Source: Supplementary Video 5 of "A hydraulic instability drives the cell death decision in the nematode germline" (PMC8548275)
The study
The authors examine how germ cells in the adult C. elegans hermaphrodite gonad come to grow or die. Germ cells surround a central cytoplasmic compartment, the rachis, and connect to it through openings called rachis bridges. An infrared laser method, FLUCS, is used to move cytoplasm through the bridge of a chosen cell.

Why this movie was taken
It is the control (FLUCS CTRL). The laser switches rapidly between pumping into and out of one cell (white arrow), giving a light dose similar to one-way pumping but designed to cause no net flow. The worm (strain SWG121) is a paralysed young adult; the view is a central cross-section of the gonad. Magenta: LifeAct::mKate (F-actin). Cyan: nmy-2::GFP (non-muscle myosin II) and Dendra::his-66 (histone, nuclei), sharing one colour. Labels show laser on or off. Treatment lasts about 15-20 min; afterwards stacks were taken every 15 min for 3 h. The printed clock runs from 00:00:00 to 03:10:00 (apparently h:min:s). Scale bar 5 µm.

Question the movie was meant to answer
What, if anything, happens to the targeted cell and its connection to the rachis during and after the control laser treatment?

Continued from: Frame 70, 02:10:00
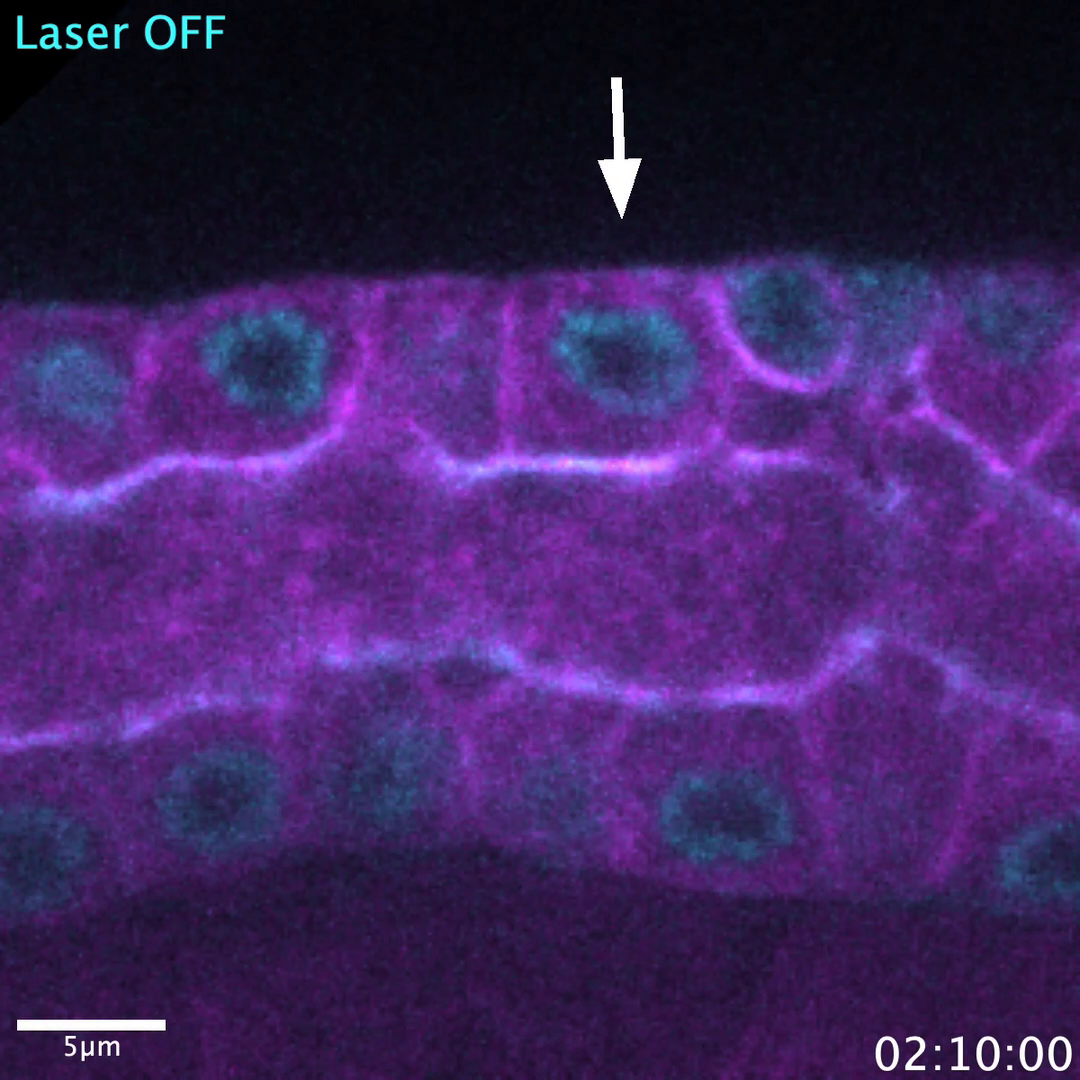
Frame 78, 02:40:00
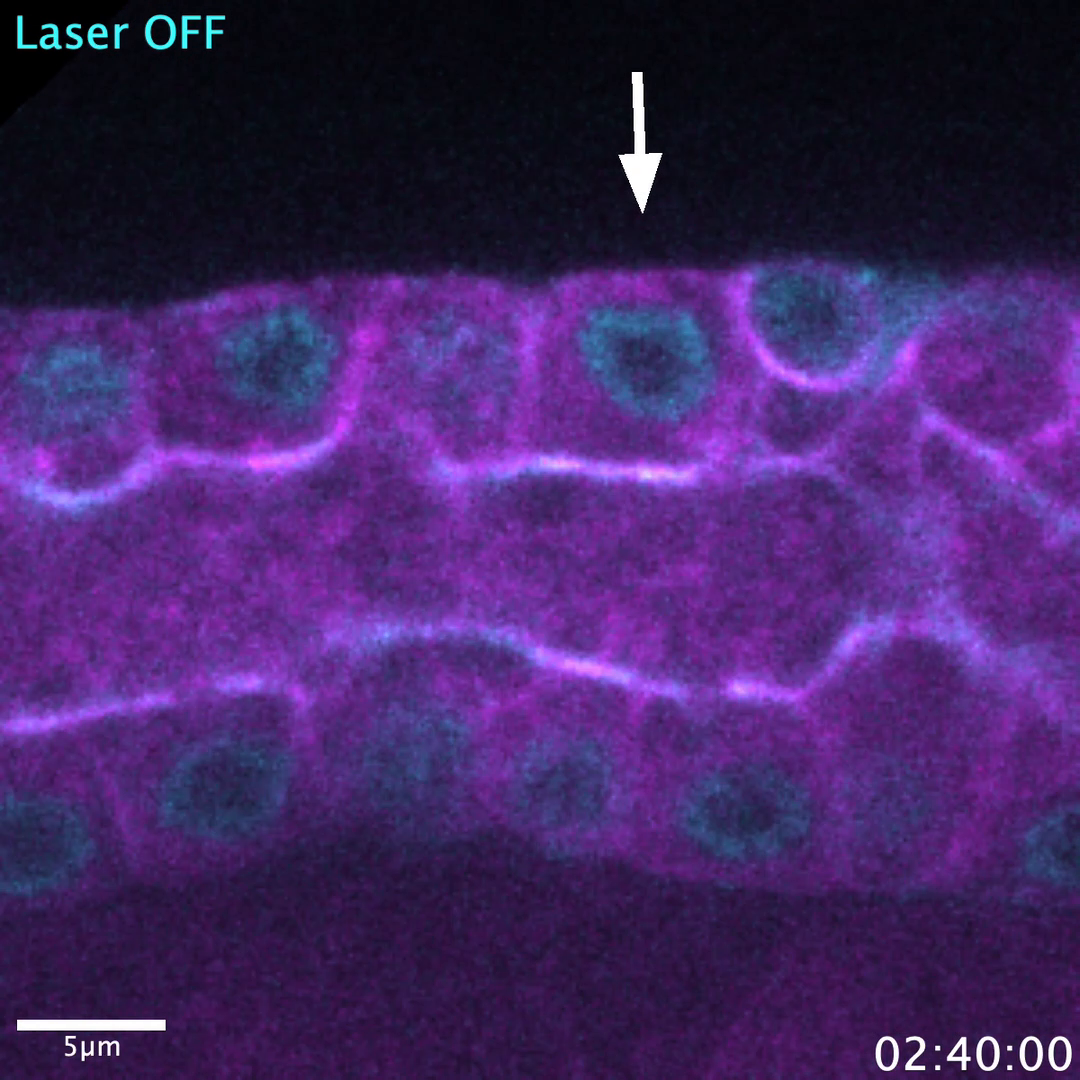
The targeted germ cell survives about 140 minutes after the control pumping, while its bridge remains uncertain. Bright F-actin and NMY-2 still line most of its base, including the site of the earlier opening, but by 02:25 this lining stops short of the side wall beside the neighbour. By 02:40 a stretch of roughly 1.5 µm there holds only diffuse actin. It could be a narrow bridge grazed at its rim or the obliquely cut base of the wall, so a sealed cell is not established. Its height reaches about 6.8 µm as the rachis slims further, to about 7 µm, and its chromatin remains an uncondensed ring.

The untreated cell beside it keeps an opening of about 2.5 µm. Across the rachis, one nucleus sharpens and a small gap appears in the lining by 02:40, so section shifts continue.

The neighbour's cup looks rounder, and the lining below it now runs unbroken into an oblique actomyosin wall by 02:25, enclosing the dark space. This strengthens the case for cellularisation. Its nucleus stays broad and uncondensed, so no death is evident, but its histone ring is barely resolved while the targeted cell's remains clear.

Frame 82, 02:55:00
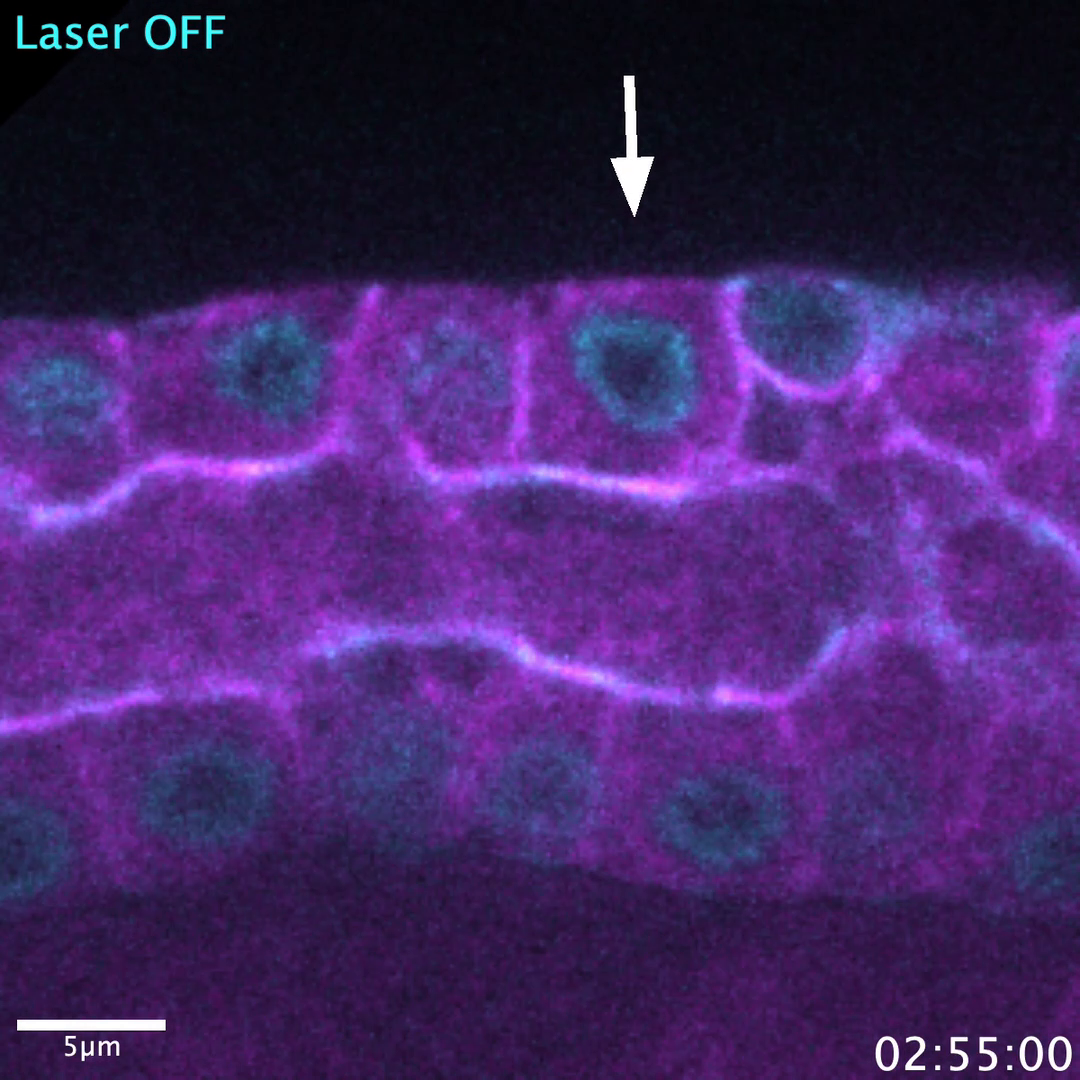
The targeted cell keeps its width and its uncondensed chromatin ring about 155 minutes after control pumping, but no clear bridge is visible in this section. Its side walls have sharpened about 7.5 µm apart, and the one facing the neighbour can now be followed down to the rachis lining. F-actin fills much of the foot of that wall, where only diffuse signal lay at 02:40, while NMY-2 there remains weak. An obliquely cut wall base explains this most simply, but a narrow bridge beside the wall is not ruled out. Lasting closure is plausible, and a bridge above or below this plane is also possible: the small gap across the rachis has mostly filled in. The adjacent untreated cell still opens by roughly 2-2.5 µm.

The neighbour's cup remains distinct, and the sharper wall separates the dark space beneath it from the targeted cell. Its nucleus stays broad and uncondensed, so it may be cellularised but shows no sign of dying. On its far side, signal in the channel shared by NMY-2 and histone has gathered against the gonad surface, perhaps from a cell cut at its edge. Farther along, NMY-2-rich boundaries crossing the rachis are better resolved, probably rounded cells bulging inward or obliquely cut lining.

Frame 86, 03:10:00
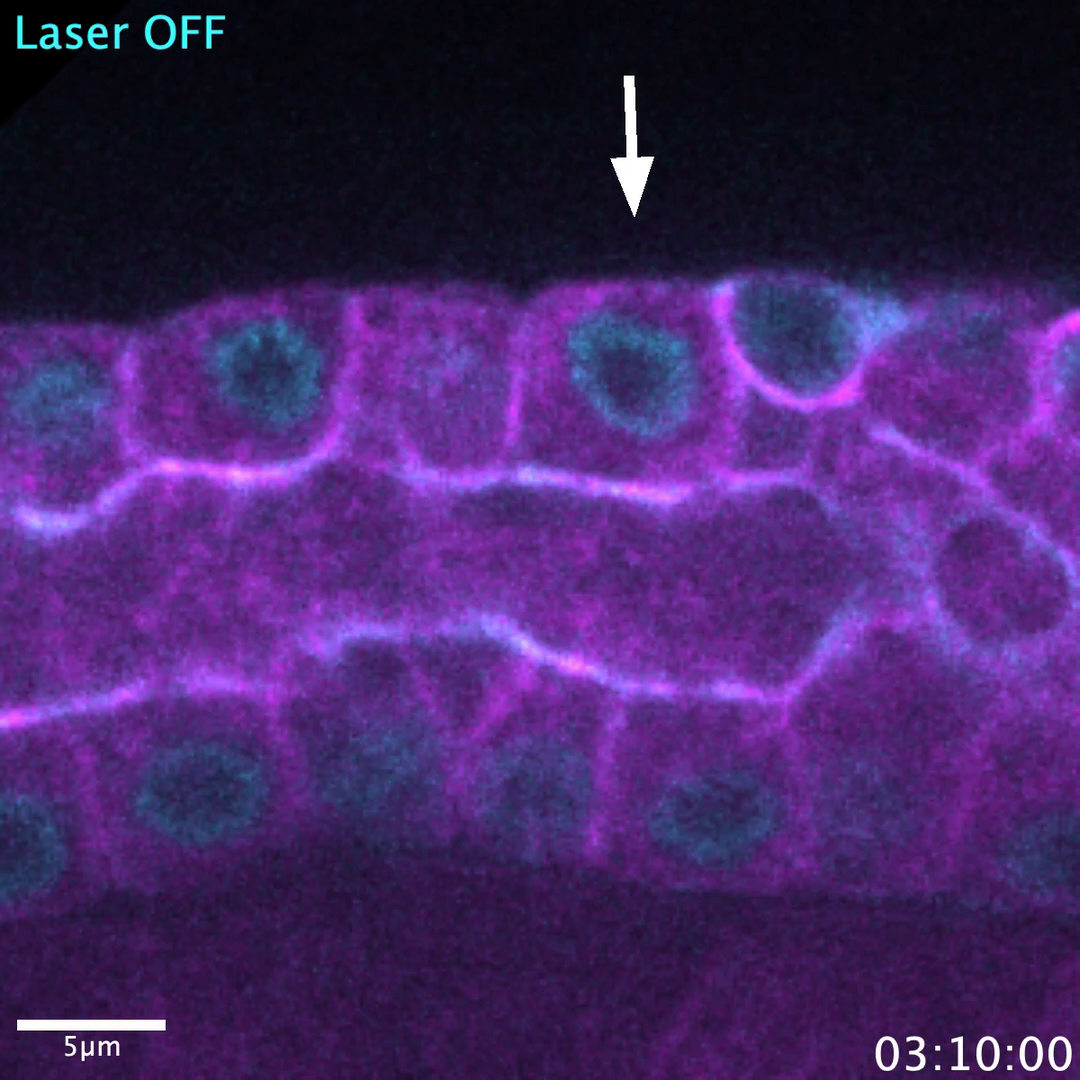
The targeted germ cell ends the recording alive and unshrunken nearly three hours after control pumping. It is still about 7.5 µm wide and about 7 µm tall, with chromatin ringing a dark centre, so the laser exposure caused no visible death or shrinkage here. Its bridge stays unresolved: F-actin and NMY-2 line most of its base, but a faint break of about 1 µm lies just inside the wall facing the neighbour and could be a narrow or grazed bridge. The adjacent untreated cell keeps a gap of about 2 µm. The rachis between the rows is now only about 6.5 µm wide.

The neighbour's cup is richer in F-actin and its lower side more continuous, supporting cellularisation. Its nucleus keeps its width, but its histone ring is no longer resolved; an off-centre cut or a change in its chromatin could explain this, and there is no compaction. Between the cup and the next cell, a wedge of bright shared NMY-2 and histone signal now sits at the gonad surface. It might be part of the small compartment seen there earlier, or sheath-cell myosin, and the shared channel cannot tell these apart. Sharper walls across the rachis suggest that a focus change contributes. Farther along, actomyosin outlines more completely a rounded compartment about 4.5 µm across without histone signal, probably a cell cut off-centre or a fragment without a nucleus.

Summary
Germ cells in this syncytial gonad open through actomyosin-rimmed bridges into the rachis, which supplies growing oocytes. At 00:00 the targeted cell was openly connected through a gap of about 3.5 µm, with an uncondensed chromatin ring. The visible gap narrowed to about 2-2.4 µm, mostly between 05:00 and 06:30, and then held. NMY-2-marked lips stayed that far apart for the rest of pumping, at 25 minutes with the laser off, and at 01:10. F-actin crossed the gap at 40-55 minutes without NMY-2. From 01:25 the site was increasingly spanned, and from 02:10 the lining was nearly continuous there, with only a doubtful break near one wall. Gaps in untreated cells also came and went, so shifting sections may explain much of this. The cell kept its width and nuclear organisation to 03:10 and grew from about 6 to 7 µm tall, mainly after 01:40.

The neighbour already had an actomyosin band at the start. Its cup became more distinct by 55:00 and persisted, suggesting partial or complete cellularisation. From about 01:10 its histone ring faded, but its nucleus did not compact.

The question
The movie answers this partly. The targeted cell clearly survives: compared with 00:00, it shows no shrinkage, chromatin condensation or acute damage at 09:00, 55:00, 01:40 or 03:10. That argues against light exposure alone causing obvious death or rounding up within three hours, in this one cell. The cell pumped outward in the companion movie behaves differently: it gathers a bright F-actin and NMY-2 spot at its base and rounds up.

During and soon after treatment the bridge stays open, though narrower in this section than at the start. Its later fate is not clear: it is open at 01:10, spanned at 02:10 and reduced to a possible 1 µm break at 03:10. The lining fills in without the bright NMY-2 ring and spot that accompany closure in untreated cells from the same study, but one section cannot separate slow closure from a grazed rim. Nor do the frames show cytoplasmic flow directly, so zero net flow remains assumed.

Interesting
1. The rachis beside the targeted cell narrows from about 12 µm (00:00) to 10.5 µm (16:00), 9 µm (01:40) and 6.5 µm (03:10), while cells on both sides deepen after 01:40. In other work excess contractility gives taller cells, smaller bridges and a narrower rachis (PMC6224597), so rising lining tension could also explain the late loss of the target's gap. The rachis narrows to a similar degree in the outward-pumping movie, so this is not specific to the control laser and may come with long imaging of paralysed worms. A section about 5 µm off the gonad's axis could mimic it, although the sharp lining and the targeted nucleus staying in view make that alone less likely. Three-dimensional volumes of unlasered, equally paralysed worms would test it.

2. The neighbour holds an actomyosin cup for three hours, with a dark space beneath it by 55:00. In other work, rings of dying germ cells close fully only 30-45 minutes before a corpse appears (PMC11376560), so more than two hours without a corpse suggests a hidden bridge, a stalled cell or slower clearance. Confidence is moderate for separation, low for its fate. Full stacks, a photoconverted cytoplasmic tracer and a CED-1 engulfment reporter would distinguish these.

3. Actomyosin boundaries cross the rachis farther along by 03:10, including a rounded compartment without visible histone. Cells may be bulging inward or a fragment pinching off; oblique sectioning is equally plausible. Confidence is low. A membrane marker and serial sections would show whether it is enclosed and contains a nucleus.

